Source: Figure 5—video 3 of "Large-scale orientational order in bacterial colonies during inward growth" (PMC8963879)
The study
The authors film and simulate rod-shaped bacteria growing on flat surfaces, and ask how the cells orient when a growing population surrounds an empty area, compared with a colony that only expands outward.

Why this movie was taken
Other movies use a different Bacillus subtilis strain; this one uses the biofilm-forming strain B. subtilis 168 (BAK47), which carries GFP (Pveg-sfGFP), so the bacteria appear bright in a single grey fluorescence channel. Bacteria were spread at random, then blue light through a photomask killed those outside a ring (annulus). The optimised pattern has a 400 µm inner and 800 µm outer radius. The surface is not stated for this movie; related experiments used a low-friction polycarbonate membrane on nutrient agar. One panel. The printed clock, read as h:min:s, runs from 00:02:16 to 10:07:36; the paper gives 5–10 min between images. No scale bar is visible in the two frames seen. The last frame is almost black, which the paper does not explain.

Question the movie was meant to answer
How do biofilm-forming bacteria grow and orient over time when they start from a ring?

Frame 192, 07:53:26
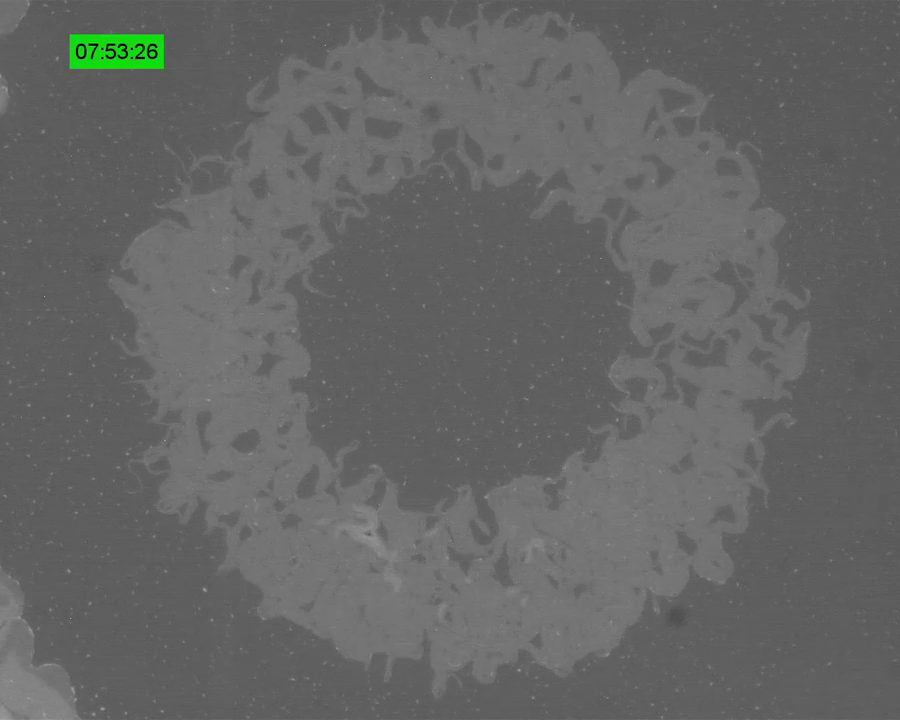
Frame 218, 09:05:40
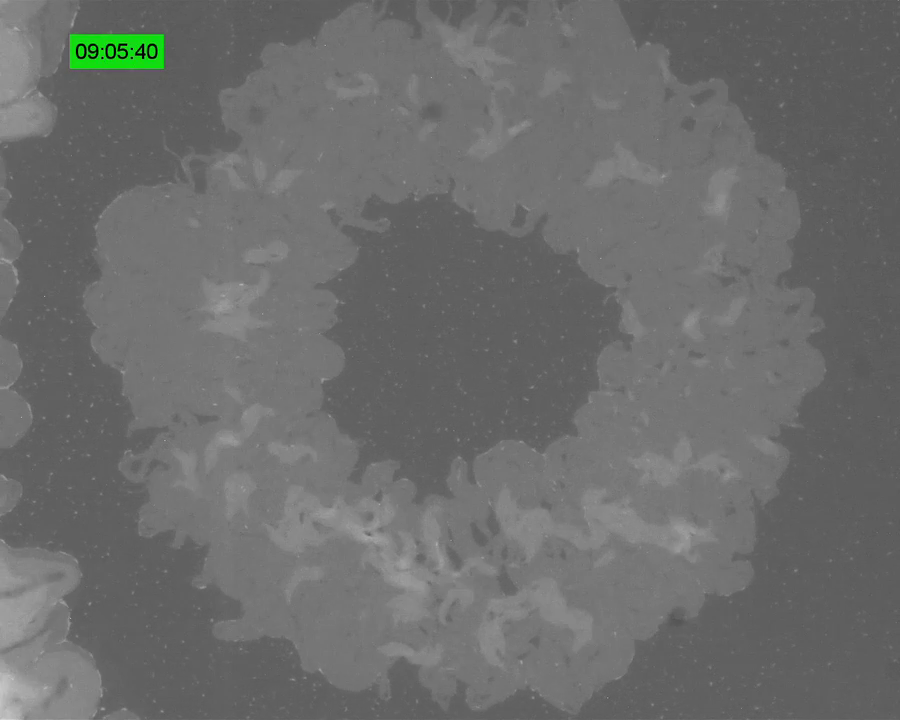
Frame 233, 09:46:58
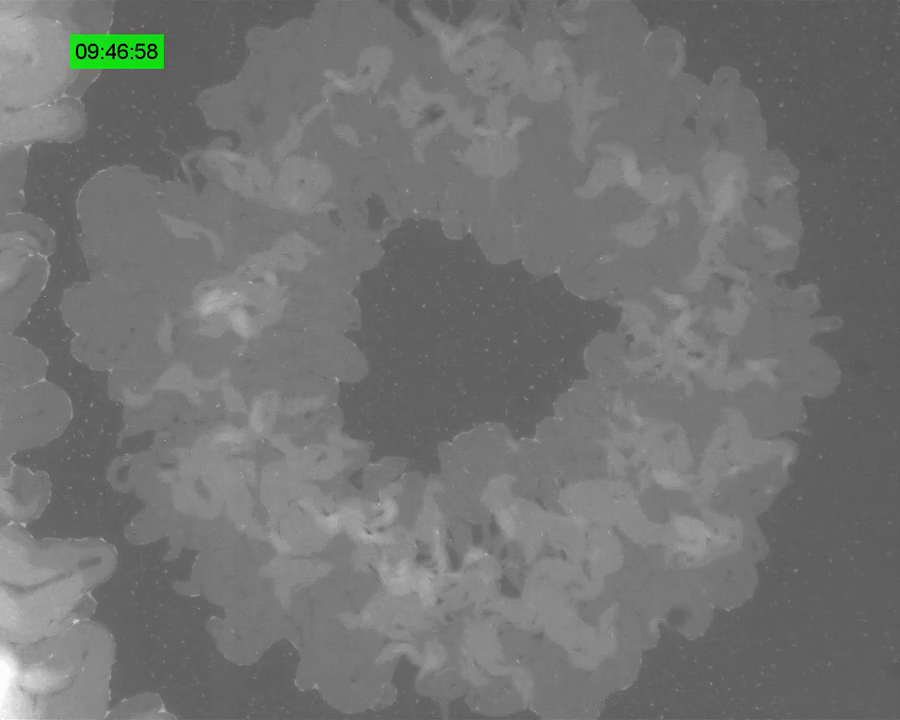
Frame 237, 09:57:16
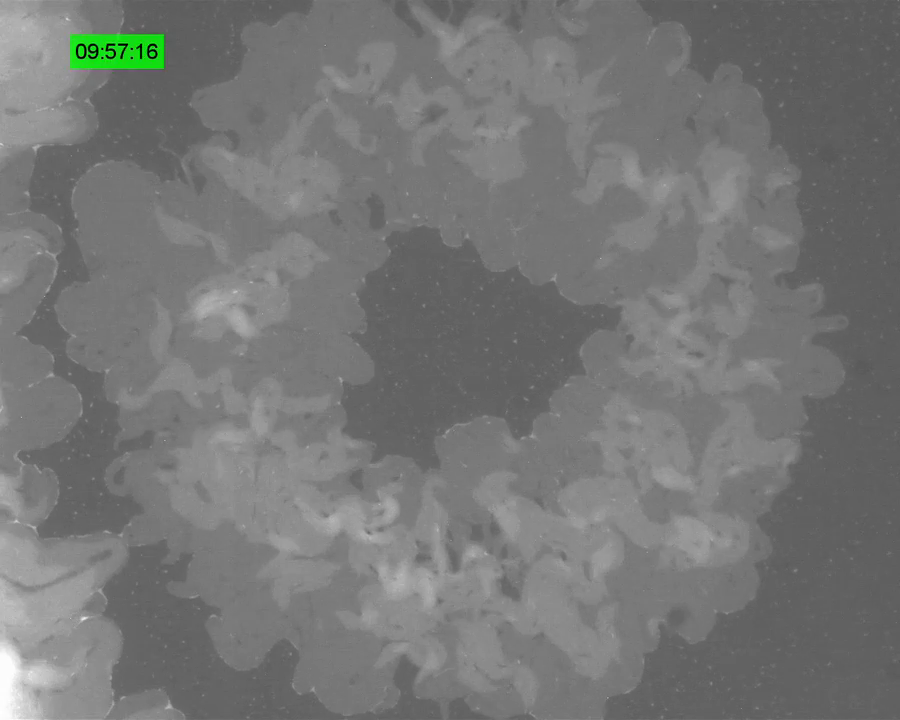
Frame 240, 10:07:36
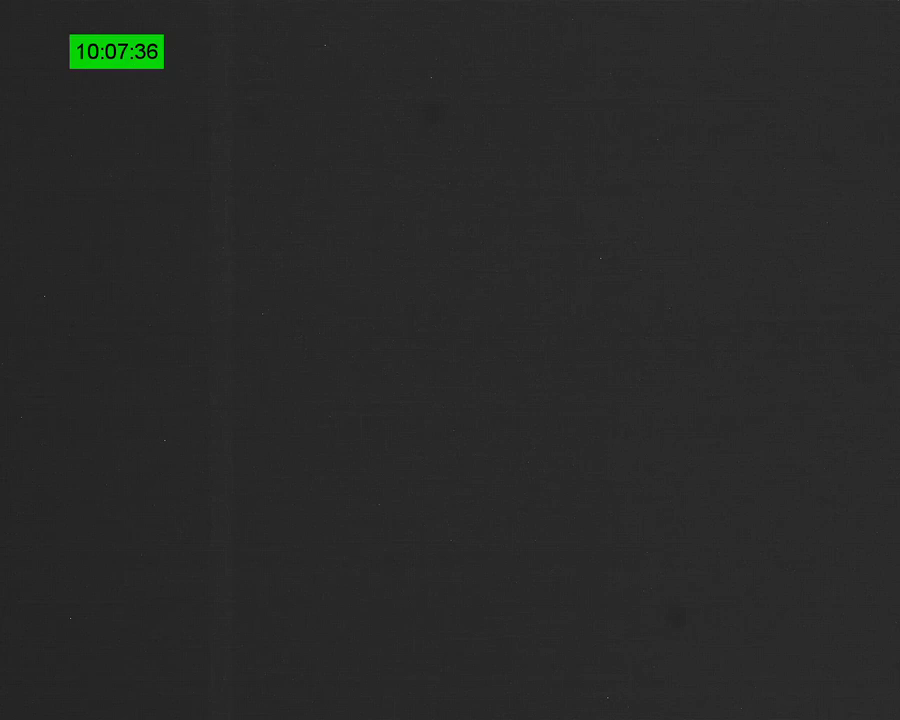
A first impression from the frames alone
Narrow gaps stay open for about two hours while cells beside them stack upward. Seen: most pockets close by about 09:05, but several slot-like dark gaps at the bottom persist from 07:53 to 09:57, bordered by some of the brightest patches. Inference: if pressure simply pushed cells into free space, these gaps should fill before neighbours climb. Cells along the walls may lie parallel to the slot, so they push along it rather than into it and act as an arch, or matrix and friction may hold the bundles in place. The gaps would then mark places where cell orientation decides whether growth goes sideways or up. The slots could also be thin first layer between stacked ridges instead of bare surface.

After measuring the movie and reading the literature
Three bare gaps stay open while neighbouring bacteria stack
In one ring of growing Bacillus subtilis, 3 of 108 enclosed pockets, all at the bottom, stayed bare for about two hours while cells right beside them piled into extra layers; what keeps them open is untested.

When bacteria grow as a sheet, one expects them to fill free surface first and climb only afterwards. The first reader saw slots at the bottom of this Bacillus subtilis ring that seem to break that order. The slots are real, but few, and their cause is untested: cells at their walls are not resolved, and the predictors I could test came out negative or not significant.

Of 108 pockets at frame 192, seven still held dark pixels at 237, and three of these, the bottom slots, had clearly stacked neighbours. Slot A falls from 591 to 122 pixels in about 70 minutes, then only to 87 in the next 83. Slot B slows but creeps shut, and C is small. All three are as dark as blur predicts for bare surface, not for one cell layer, and the image does not drift. The colony was still growing: the clearing edge advanced about five to seven pixels per image. Stacking beside A began while A was still shrinking. That overlap is the finding.

Much speaks against a special mechanism. Larger pockets last longer, and neither slot shape, radial direction nor distance from the ring's centre predicts survival. Elongated pockets close slightly faster, and pockets without stacks also slow late. Survival beside stacks was 3 of 7 against 9 of 36, not significant. In a cruder measure, brighter sites had shorter-lived pockets, although filled sites can stack themselves. The bottom clustering is weak, p=0.054, with the region chosen afterwards.

Other movies help only in part. In the 1138 ring, one gap lasts about 90 minutes near the inner edge, with no stack seen beside it at two images checked; another, beside a stack, keeps shrinking. In the high-magnification movie three small voids persist between packets of differently oriented cells, away from the growing stack. A supplementary panel for strain 168 shows dark cores inside folded chains, with chains along their walls. These suggest that misaligned bundles jam, but at a much smaller scale than the slots.

I put jamming first at 35%, chance persistence of larger pockets second at 25%, with pressure relief, pinning by a speck fixed at A's tip and arching below.

The paper attributes stacking to stress near the critical radius; the text and figures I opened do not report lasting gaps. The nearest work opened links friction to buckling in chaining B. subtilis and defects to layers and holes in Myxococcus. What remains new is modest: bare slots beside stacks, three in one movie. Following cell orientation at gap walls in several rings would decide.

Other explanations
1. Nothing special: larger pockets last longer and all pockets slow late, so a few are left by chance (about 25%). For: area predicts lifetime (rho 0.44, p=2e-6), minor axis 0.48; late slowing without stacks. Against: A's plateau after fast closure, while the clearing edge speeds up.
2. Upward escape relieves pressure and stops closure (about 12%). For: A, B slow as rims brighten; rho -0.14 to -0.21 between stacking and wall speed over non-independent gap-intervals. Against: survival from 207 is 3/7 with vs 9/36 without stacks, p=0.38; from 214 7/10 vs 9/21, p=0.25. Over 108 pockets, brightness at the pocket's site goes with shorter life (rho -0.28, p=0.003), though a filled site can itself stack, which biases this.
3. Debris or a membrane flaw pins the wall (about 10%). For: a speck at A's upper tip stays within 1 px from frame 23 to 237. Not shown for B or C.
4. Slot geometry or arching along walls, the first reader's idea (about 8%). Against: aspect (rho -0.10, p=0.32) and radial alignment (-0.09, p=0.36) do not predict lifetime; elongated pockets close slightly faster (rho 0.16-0.19). Shape is not cell orientation, so arching is not excluded.
5. Local loss of growth under stacks (about 5%): untested.
6. Matrix specific to strain 168 (about 3%): a lasting 1138 gap speaks against it, but n=1.
7. Artefact (about 2%): checks.

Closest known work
Nearest opened: PMC6533293 (keyword passages): chaining B. subtilis; friction localises stress, giving buckling, defects and 3D structures. Same species and mechanics; lasting bare gaps beside stacks did not appear in the passages read.
PMC11754464 (keyword passages): Myxococcus layers at +1/2 defects, holes at -1/2 defects (citing earlier work). Closest on orientation; driven by motility, not growth.
PMC4208374 (keyword passages): E. coli planar-to-bulk transition by mechanical forces; gaps not tracked in the passages read.
Abstract only: PMC12106844 (verticalization and colony expansion), PMC6180060 (E. coli active nematic), PMC13469578 (persistent holes in epithelial monolayers), PMC5856753 (adhesion and microcolony shape).
Left as new: the measured overlap of stacking with adjacent bare surface, 3 slots in one movie.

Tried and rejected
Thin first layer in the slots: rejected. Slot shape as predictor of lifetime: no effect. Stacking beside a gap as predictor: not significant, and opposite in sign in the cruder site measure. Mid-ring position: radius not predictive. Strain-168 matrix as sole cause: unlikely, on one 1138 gap. Bright specks as flow tracers: dropped, A's speck is stuck. In Fig 5-video 2 a round fixed dark spot (658 -> 520 px) was not counted as a void, and two other dark patches seen in early images were not seen later. Literature searches found no direct match.

